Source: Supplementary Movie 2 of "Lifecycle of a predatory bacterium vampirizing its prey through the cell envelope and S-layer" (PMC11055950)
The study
The authors use live time-lapse microscopy and cryo-electron microscopy to follow the life cycle of Bdellovibrio exovorus, an obligate predatory bacterium described as epibiotic (it stays on the outside of its prey), and the fate of the prey bacterium Caulobacter crescentus.

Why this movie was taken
It is part of the basic live description of the predator's cycle. Wild-type C. crescentus CB15N cells (unsynchronized, with an S-layer) are immobilised on chitosan-coated glass in a microfluidics chamber, and filtered B. exovorus cells, which are smaller and vibrioid, are flowed in at about one predator per prey. Single panel, phase contrast (100x objective), with no fluorescent marker; cells look dark on a grey background. About 28 °C. The methods give one image every 5 min for the first 2 h, then every 2 min, with time 0 as the mixing of predator and prey. The printed clock (hours, minutes) runs from 00h00m to 05h29m. No scale bar is visible in the frames seen.

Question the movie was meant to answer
What happens over time to the predator cells and to the prey cells after they are brought together?

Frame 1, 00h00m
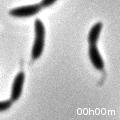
This is a two-species system in which a small predator, Bdellovibrio exovorus, can multiply only at the expense of a larger Gram-negative prey, Caulobacter crescentus. From other work, the flagellated predator finds the prey, attaches to its outer surface and stays there. It draws the prey's contents across the envelope, grows on them, then divides to release new attackers. Caulobacter normally divides asymmetrically, producing a stalked cell that can re-enter the cycle at once and a motile swarmer that must first differentiate. Its S-layer is the outermost surface a predator meets. The movie tests how long attachment, feeding and predator division take, and whether the drained prey bursts, shrinks or keeps its shape.

At mixing, the prey look intact and actively cycling. Their bodies are uniformly dense, which in phase contrast means the cytoplasm is still full. Several are predivisional: the isolated cell is pinched at its middle and carries a thin, curved stalk at one pole, and the two prey at the edges of the field also narrow at division sites. The cell between them shows a fainter polar stalk and a shallower waist. I see no predator clearly attached yet, so this is the pre-attack baseline.

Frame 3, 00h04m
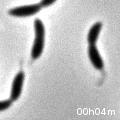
The prey are still in their normal division programme, and no predator has visibly engaged them. All the Caulobacter bodies stay equally dense and keep their outlines, so none shows a loss of cytoplasm, and no small vibrioid cell appears against a body, pole or stalk.

The isolated predivisional cell remains joined at its waist, with no convincing deepening beyond small focus differences. That fits what is known of Caulobacter division, in which FtsZ-guided wall synthesis and envelope constriction take tens of minutes, so four minutes should add little. Its division machinery is probably still working, but this interval is too short to show it.

One caution on timing: the clock advances in steps of a little over 2 min, whereas the methods give 5 min steps for the first 2 h. Clock zero may therefore not be the moment of mixing, and I would not yet time attachment from it.

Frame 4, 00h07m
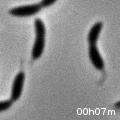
The tracked prey are still unattacked and dividing, but a new cell has reached the edge of the field beside the isolated predivisional cell. It appeared within three minutes, far too fast for growth, so it must have swum in, been carried by flow or settled from above. Only one dark, tapered end is visible, so its identity is open. It could be a Caulobacter swarmer, which swims until it commits to a surface, or a B. exovorus attacker, which should be smaller. It touches none of the prey in view.

Those prey remain uniformly dense, with waists and stalks essentially as before, so no cytoplasm has visibly been lost. The overall shift in background and halo brightness affects the whole field, so it is optical and not a change in cell mass.

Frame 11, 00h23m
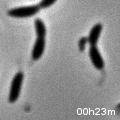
A B. exovorus attacker has now engaged the isolated predivisional prey. Between 11 and 14 min, a small, curved cell arrives with one end against the non-stalked half (the future swarmer), just beside the division site. It keeps that end-on contact through 23 min, which argues for stable adhesion rather than a passing collision. From other work, predators of this type attach by a pole; here its molecular link and any passage through the S-layer cannot be seen. The prey stays equally dense, so there is no visible drainage yet.

The unattacked Caulobacter carry on growing and dividing. The lower pair separates between 14 and 16 min: the stalked daughter stays, while its sister, presumably the motile swarmer, leaves view. The middle cell lengthens slightly, by about 2%, and its waist deepens gradually, consistent with continuing envelope growth and FtsZ-guided constriction. A faint small body near the stalked daughter at 23 min may be another predator out of focus.

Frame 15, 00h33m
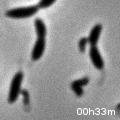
The predator population is still searching, and a second prey is now engaged. A small cell touches the free pole of the recently divided stalked daughter at 28 min, but none is there at 30 min. By 33 min a slender, curved cell rests end-on against that daughter's flank. This could be the same predator returning or a different one. A brief contact followed by another suggests that first touch is reversible; whether the new one is firm needs later frames. The faint body noted earlier persisted beside the first visitor, so it is a separate object, still unidentified.

The first predator has now held its contact for about 20 min, and its prey remains equally dense. Stable attachment therefore precedes any visible drainage. The prey has nonetheless shortened by about 4%, while the still unattacked middle cell keeps lengthening. The attacker has probably already disturbed the prey's growth or turgor, and may be breaching the envelope or taking up nutrients below what phase contrast can detect.

A V-shaped pair arrives by 26 min near the attacked prey's stalk and stays. It is probably two joined cells, perhaps a small swarmer carrying a predator, or two predators.

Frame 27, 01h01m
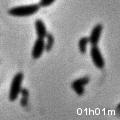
Attachment has become stable on three prey, which now look arrested rather than drained. Between 33 and 35 min a third B. exovorus lands end-on just beside the middle predivisional cell's waist and holds there through 61 min. The predator on the stalked daughter also stays, so its contact is firm; its body now looks kinked or two-lobed, probably through pivoting or overlap with the faint neighbour, as division seems premature.

The first predator, attached for nearly 50 min, has become steadily longer and denser, its projected area up by almost half since just after landing. A slow, continuous rise fits early growth on prey nutrients better than a change of focus or tilt.

The three prey stay dense and stop elongating. The middle cell had been lengthening until it was attacked; it then loses about 5% of its length, most of it within roughly 20 min, and the isolated cell has lost about 6% since its own attack. Because each decline follows that cell's attachment, predation probably halts envelope growth and lowers turgor or volume, perhaps by disturbing energy supply or the membrane. Neither attacked predivisional cell separates, although the isolated one was already pinched at clock zero. The pair at the field edge also remains joined, so stalled separation is not by itself specific to predation. The V-shaped pair is essentially unchanged.

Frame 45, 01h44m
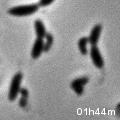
The attached B. exovorus are now growing while still fixed to their prey. Over these 43 min the first predator, attached for about 90 min, gradually becomes longer and more strongly curved. The one at the middle cell's waist thickens and darkens, its free end bending toward the other half of the prey. The lobed predator on the stalked daughter also looks denser. The contacts hold steady throughout, so growth explains this better than tilt or focus, presumably fed by prey macromolecules broken down and imported at the attached pole. No predator has divided.

The prey keep their shape without bursting. On the isolated cell the attacked, non-stalked half looks marginally paler than its stalked half, a tentative first sign of drainage. If it holds, constriction may already have separated the two cytoplasms. The middle cell shows no such change: its two halves differ no more than before it was attacked.

The edge pair, with no predator visible, also neither elongates nor separates. Arrest therefore does not need a visible attacker; nutrient-poor medium, or a predator on the part outside the view, could cause it.

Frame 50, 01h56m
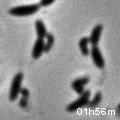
A fresh group of cells has joined the scene, while the established predator–prey pairs barely change. Between 01h53m and 01h56m a prey-sized, dense rod appears beside the V-shaped pair, one end touching or overlapping its lower arm. A smaller, tapered cell rests with one end against the rod's flank, much as the attached B. exovorus do elsewhere. Both appeared within one interval, so they were transported or swam in rather than grew there. They probably arrived together as an already attacked Caulobacter, drifting loose until it caught on the surface or its neighbours, though separate arrivals or a second Caulobacter remain possible. Later frames must show whether they stay.

The three established predators keep their attachment points, and their lengths and curvature change little; their prey keep their shape. Twelve minutes is too short to show clearly the slow growth inferred over the previous 43 min, and the tentative paling of the isolated cell's attacked half has not clearly advanced. No predator has divided.

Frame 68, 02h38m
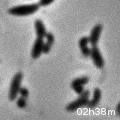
Predation has become visible as a loss of prey contents: attacked Caulobacter are turning paler while their B. exovorus grow. The stalked daughter pales clearly and gradually along its whole length, and the attacked half of the isolated predivisional cell is greyer than its stalked half, which has itself begun to pale. The middle cell, attacked last of the three, has paled least. The recently arrived rod also fades along its length and stays palest at the end near the V-shaped pair. The edge pair, with no predator visible, stays dense, so focus or illumination is an unlikely cause. Each prey largely keeps its outline, suggesting that the wall still holds while cytoplasm is digested and exported to the predator.

The rod and its small partner have stayed together, and the partner has lengthened, which supports a feeding pair. The first predator is longer and hooked, its free end now close to the stalked half; whether it touches is unclear. The lobed predator on the stalked daughter is now two compact, dense bodies with a narrow link. It may be constricting to divide, though its kinked shape was present early, so bending out of focus or two overlapping predators remain possible; no daughter has left.

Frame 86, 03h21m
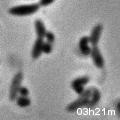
Predation is now draining the prey deeply, and that material is probably becoming B. exovorus biomass. The stalked daughter fades steadily to a pale body that keeps its outline, suggesting that digested cytoplasm is leaving through a still-supportive envelope. The isolated predivisional cell's attacked half pales further, and its stalked half now pales clearly, most strongly nearest the waist. The two cytoplasms may therefore still connect, weakening my earlier compartment idea, unless the predator feeds on both halves. The edge pair stays dense.

The hooked predator thickens into a dense crescent. The middle cell's predator now shows two dense ends with a thin link, possibly constricting. On the stalked daughter, the outer of the two bodies enlarges while the inner stays compact; unequal division or two predators could explain this. No daughter leaves.

On the rod, the predator's free end, upright until about 02h55m, curls over step by step from 02h57m and by 03h09m arches back to the rod's faded end, closing a ring. A lengthening filament bending on its fixed pole would do this; a second small cell landing there is possible but less likely.

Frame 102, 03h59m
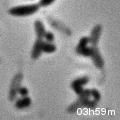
The predators appear to be moving from growth into division, still beside prey whose contents are running out. On the stalked daughter, the larger outer body elongates and by 03h47m is itself two-lobed, while the inner body stays compact. Three units would fit one B. exovorus filament constricting at more than one site (non-binary division), though two original predators remain possible. At the middle cell, the link between the two dense ends fades and the lower body lengthens away from the prey, suggesting that septation is near completion or that a daughter is swinging free. The hooked predator gradually gains a dense outer lobe from a faint shadow: a third segment, or a hidden part coming into focus. No daughter visibly departs.

All attacked prey pale further, now including much of the isolated cell's stalked half, so drainage has reached both halves; shared cytoplasm or feeding at both sides could explain this. Their outlines persist without bursting. The edge pair stays dense.

A pale, prey-sized rod drifts in between 03h49m and 03h54m and settles beside the middle cell with no predator visible on it. It is probably a Caulobacter drained elsewhere, which would mean that a spent envelope can hold its shape even when carried loose.

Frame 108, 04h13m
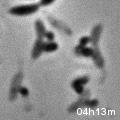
The predator cycle has reached release: B. exovorus progeny are leaving while their prey remain as pale but shaped envelopes. On the stalked daughter, the outer two-lobed body swings away from the inner one by 04h06m, blurs around the prey's end, and is gone by 04h13m. That blur fits newly mobile cells, probably flagellated, though flow could also carry them off. I cannot tell whether it left as one body or two. The inner body stays attached, so one product apparently remains behind. The faint speck exposed nearby lies where the faint body sat at 23 min, so it is probably the same inert object and not a daughter.

On the rod, the ring swings open at 04h11m, its outer part still seemingly joined to the predator. By 04h13m that part is gone and only a short dense body remains at the flank. The arch was therefore most likely the predator's own bent outer part, now released as progeny.

The hooked predator becomes notched between 04h04m and 04h06m, leaving a compact lobe separated from a two-part remainder, which supports constriction into perhaps three units. The middle cell's predator changes little.

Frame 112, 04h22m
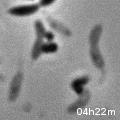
Release now completes on three prey: the B. exovorus progeny leave, and the cell still anchored goes last. The hooked predator opens by 04h15m into three dense lobes. Only the first is held by its tapered end to the prey's non-stalked half, which suggests one feeding site and favours a shared cytoplasm behind the drainage of both halves. By 04h18m the outer two look like one curved body, so the predator made two or three cells; non-binary division remains likely but unproven. The outer part is gone by 04h20m and the anchored cell by 04h22m, a little over four hours after attaching.

The rod's remaining predator leaves by 04h15m. The stalked daughter's shifts along the flank and is gone by 04h22m. Such staggered departures suggest each adhesion is undone separately, probably followed by swimming.

The vacated prey stay pale, shaped and unburst, and the isolated cell keeps its stalk, so the wall probably outlasts the digestion. On the middle cell, the lower predator body becomes faintly two-lobed, perhaps dividing.

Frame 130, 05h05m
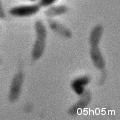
The middle cell's B. exovorus now completes its cycle. The outer two-lobed body stays steady until about 04h39m, then pivots and blurs from 04h41m while its anchored sister keeps still and sharp. Movement or tilt of a loosened body would explain this, and flagellar motion is possible but unseen. The outer body is gone by 04h53m; the anchored cell remains alone, shifts outward at 04h56m and is gone by 04h58m, roughly 4 h 20 min after attachment, close to the first predator's timing. The anchored cell again leaves last. Three dense units again suggest non-binary division, but I did not see the two lobes part.

All four vacated prey remain pale and shaped without bursting, probably because peptidoglycan still supports the envelope. The middle cell's smoother waist may just mean the predators' optical halo no longer hides its edge.

A second pale rod appears beside the edge pair between 04h25m and 04h27m, perhaps another already drained prey that drifted in. The edge pair stays joined but begins to pale slightly, a possible first sign of drainage by a predator outside the view. The V-shaped pair stays dense, which makes focus or illumination an unlikely cause and weakens my idea that this pair is a swarmer being fed upon.

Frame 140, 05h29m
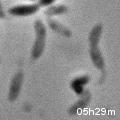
The cycle is over at the tracked sites, and the drained Caulobacter neither recover nor fall apart. The four vacated prey keep the same pale density and shape through this interval, which is 31 min or more after their last predators left. Their paling therefore seems to need an attached B. exovorus: a large unsealed breach should have let the remaining contents leak out, unless what remains is mostly envelope and material too large to escape. The feeding site is probably small or resealed, though phase contrast cannot show it. The absence of bursting, and the isolated cell's persisting stalk, fit a peptidoglycan wall left largely intact. With no regained density or growth, these cells are probably dead.

No new predator settles on the drained prey, which may offer little food, or on the visible part of the edge pair. That pair nevertheless keeps paling slightly, to about the density at which the tracked prey first looked drained, so a predator on the part outside the view may have begun a later cycle; slow loss without predation remains possible. The V-shaped pair shows no comparable change, and its identity stays unresolved.

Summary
*Bdellovibrio exovorus* holds onto the outside of *Caulobacter*, and its growth there tracks the loss of the prey's contents. At clock zero the prey are dense, and several are predivisional. Predators attach end-on to three tracked prey between 11 and 35 min, and a fourth prey drifts in by 01h56m, probably already attacked. The first effect on the two predivisional prey is a halt in elongation and a 5–6% shortening within the hour, before any clear paling. Attached predators visibly lengthen, thicken and curve by 01h44m; the first one's projected area roughly doubles by 02h10m and triples by 03h49m. Prey paling is clear by 02h38m and deep by 03h21m. Imported prey macromolecules probably feed this growth, though phase contrast cannot show the transfer. The predators then become two-lobed and, on three prey, three-lobed. Progeny depart between about 04h06m and 04h58m, the last ones roughly 3 h 50 min to 4 h 20 min after attachment on the three timed prey. The emptied prey keep their outlines to 05h29m, and the isolated cell keeps its stalk, so the peptidoglycan probably survives. None regains density or divides. Two pale rods that drift in late are probably other drained prey.

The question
The movie answers this clearly for cell fate and largely for predator reproduction. Attached predators stay outside the prey, grow, appear to constrict and leave (00h33m, 01h56m and 04h13m, with final departures at 04h22m and 04h58m). Attacked prey first stay dense, then fade without visibly bursting, ending as pale, shaped and probably dead cells (04h13m and 05h29m). Three predator-derived units are seen on each of three prey, which fits the triplet progeny named in the authors' legend, but overlapping lobes and blurred departures hide the final separations. Clock zero may not be the moment of mixing. Phase contrast cannot show the transport route, membrane integrity or death directly, and only four prey are followed.

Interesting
First, one predator, anchored on the future-swarmer half, accompanies paling of both halves of a pinched predivisional cell. The two cytoplasms may still connect, or the predator's free end may also feed. I am confident of the paling, less of its route. Photobleaching a diffusible fluorescent protein in the prey would test continuity, and cryo-electron tomography would locate contacts.

Second, on all four prey the outer part leaves first and the anchored cell last, within one to a few frames. The anchored cell may feed until its siblings separate, and three lobes point to non-binary division. In the related B. bacteriovorus, division can be binary or non-binary depending on prey size (PMC10294633). Confidence is high for the order, moderate for the number. Labelled predator membranes, chromosomes and FtsZ would resolve it.

Third, the edge pair, with no visible predator, neither elongates nor separates over 05h29m, yet pales slightly after about four hours while the V-shaped pair does not. A late attack on the part outside the view could explain the paling; starvation could explain the arrest, although the middle cell did lengthen until it was attacked. Confidence is moderate for both observations, low for their cause. A wider field, and predator-free and nutrient-fed chambers, would test it.

